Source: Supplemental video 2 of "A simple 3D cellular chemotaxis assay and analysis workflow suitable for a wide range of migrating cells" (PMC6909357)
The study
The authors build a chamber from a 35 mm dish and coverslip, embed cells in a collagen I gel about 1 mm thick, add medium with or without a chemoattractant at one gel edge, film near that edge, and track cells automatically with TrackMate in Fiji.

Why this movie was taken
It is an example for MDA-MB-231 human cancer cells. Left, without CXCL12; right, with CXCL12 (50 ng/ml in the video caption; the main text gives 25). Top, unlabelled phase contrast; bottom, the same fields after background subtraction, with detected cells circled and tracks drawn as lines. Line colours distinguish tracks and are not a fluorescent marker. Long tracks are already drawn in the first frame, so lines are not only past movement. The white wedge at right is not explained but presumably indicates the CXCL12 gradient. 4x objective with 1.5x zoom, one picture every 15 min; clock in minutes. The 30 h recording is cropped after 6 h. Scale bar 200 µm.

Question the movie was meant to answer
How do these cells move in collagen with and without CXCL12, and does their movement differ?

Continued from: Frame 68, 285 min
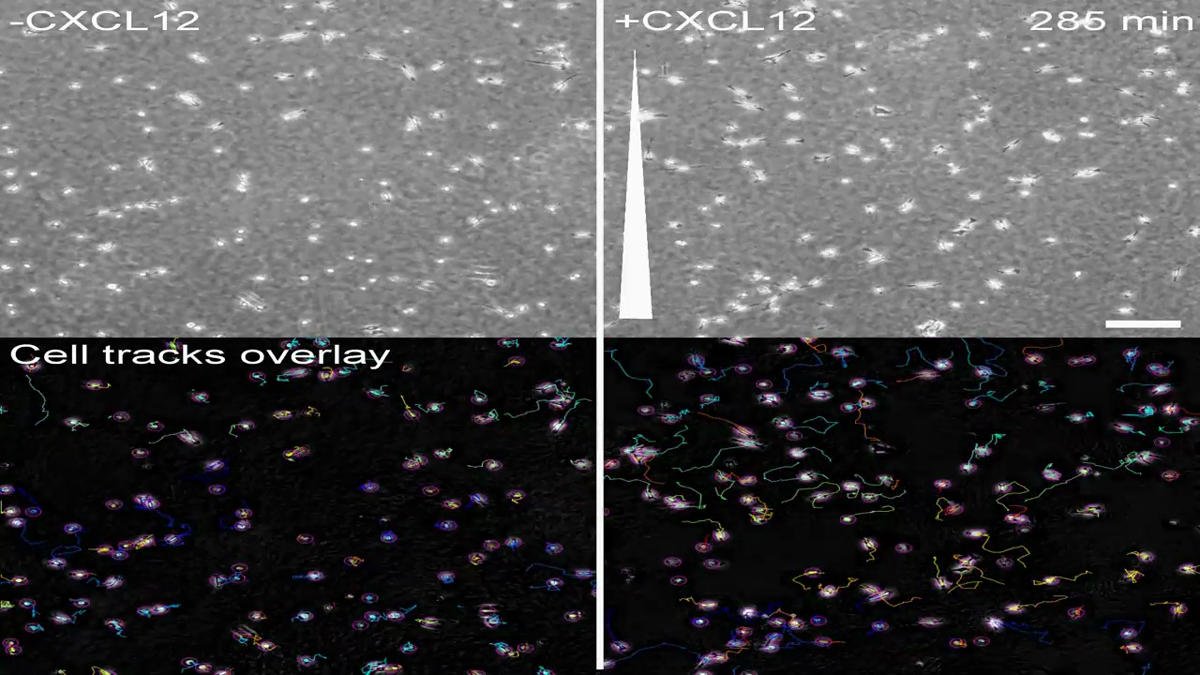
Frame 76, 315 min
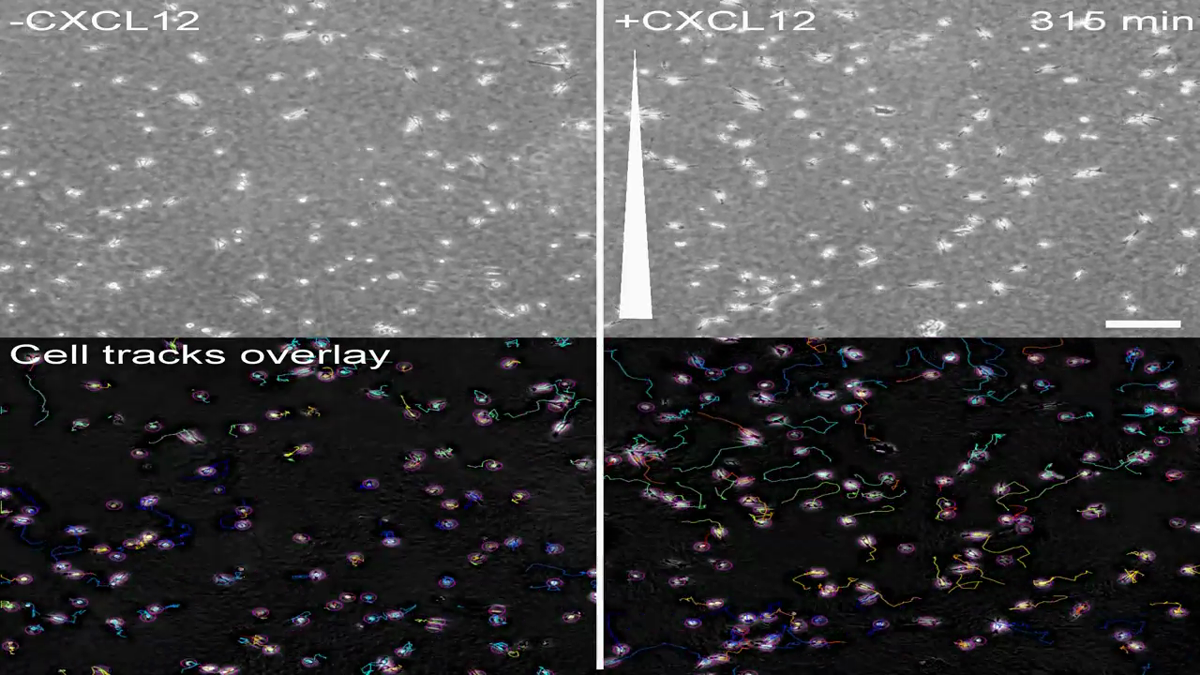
In this half hour most cells in both gels stay within a few µm, and several apparent shape changes are really neighbours parting or meeting. Without CXCL12, a long oblique body level with the wedge's wide end loses one end by 300 min because a rounded cell separates from it and moves away by about 25 µm; the remaining cell stays put. The bodies overlapped beforehand, so this is not good evidence for retraction without a step. The control pair that had straightened resolves into small bodies still lying in a row, which favours contact or overlap over fusion.

With CXCL12, two neighbouring cells in the narrower half of the presumed gradient come together into one large bright body at 300 min, which already shows dark clefts at 315 min. Contact or overlap fits better than contraction or mitotic rounding. Elsewhere a spindle in the same half travels about 60 µm, mostly across the gradient and slightly toward the narrow end, becoming compact as it goes. The long spindle near the wide end holds position.

Neither population advances together, so guidance gains no support. Moves above 20 µm are still commoner with CXCL12 (12% against 7%), but the gap is small here.

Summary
MDA-MB-231 cells move through collagen in slow, intermittent steps: a protrusion extends, grips fibres (through integrins, in other work), builds contractile tension, and carries the body forward when one end lets go. At 15 min both gels hold mixtures of compact and spread cells, with long thin processes commoner in CXCL12. In CXCL12, one very long spindle loses its process at 60-75 min and is pulled about 60 µm, against the presumed gradient, by 90 min; another shortens at 135-150 min and ends up some 50 µm away, mostly across it. Control cells also step 30-40 µm, so motility does not need added chemokine. Many other changes are encounters: control pairs touch and part by 120 min, cluster neighbours in CXCL12 overlap at 165 min and separate by 195 min, and two cells converge into one oblique body by 240 min that compacts by 270-285 min. I see no clear division.

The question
Largely answered for speed. CXCL12-exposed cells move more: in every interval from 15 to 315 min a larger fraction shifts by more than 20 µm (31% against 15% at 15-60 min, 12% against 7% at 285-315 min). The authors' own demonstration, which analyses this CXCL12 field, gives average speeds of 0.71 µm/min with CXCL12 (106 cells) and 0.56 without (89 cells). This fits chemokinesis, but with one field per condition, unequal density and shape, and tracking noise, the cause is not proven. Chemotaxis is unsupported: among cells followed for at least four hours, the mean shift toward the wide end is about 1 ± 4 µm, and of 45 that moved over 40 µm, 24 went that way. A weak bias cannot be excluded; in other work this line moved up CXCL12 gradients in collagen (PMC3711811), and one study found very small forward migration indices, at most about 0.015 in cells of intermediate elongation (PMC13345270). Replicates and a measured gradient are needed.

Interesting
1. One long spindle near the wide end in CXCL12 creeps only about 55 µm in five hours and holds within several µm from 120 to 240 min. Balanced adhesions may hold both ends. The slowness is clear; the mechanism is a guess. Collagen reflectance with traction mapping, then laser severing one process, would test it.

2. Neighbours meet, overlap and part in both gels, and some line up tip to tail, such as the cluster near the wide end in CXCL12 by 240-285 min. They may follow the same collagen fibres. The rows are clear; the guidance is a guess, and overlap in depth can mimic contact. Image fibres with z-stacks and labelled membranes, and compare random with aligned gels.

3. Long thin processes are already commoner in CXCL12 at 15 min. Rapid CXCR4-driven spreading, earlier exposure, unequal gels or a different focal depth could explain this. The difference is moderately convincing, its cause unknown. Film the same gels before and after addition, with uniform CXCL12 and the CXCR4 blocker AMD3100, and relate each cell's CXCR4 level to its shape and speed.

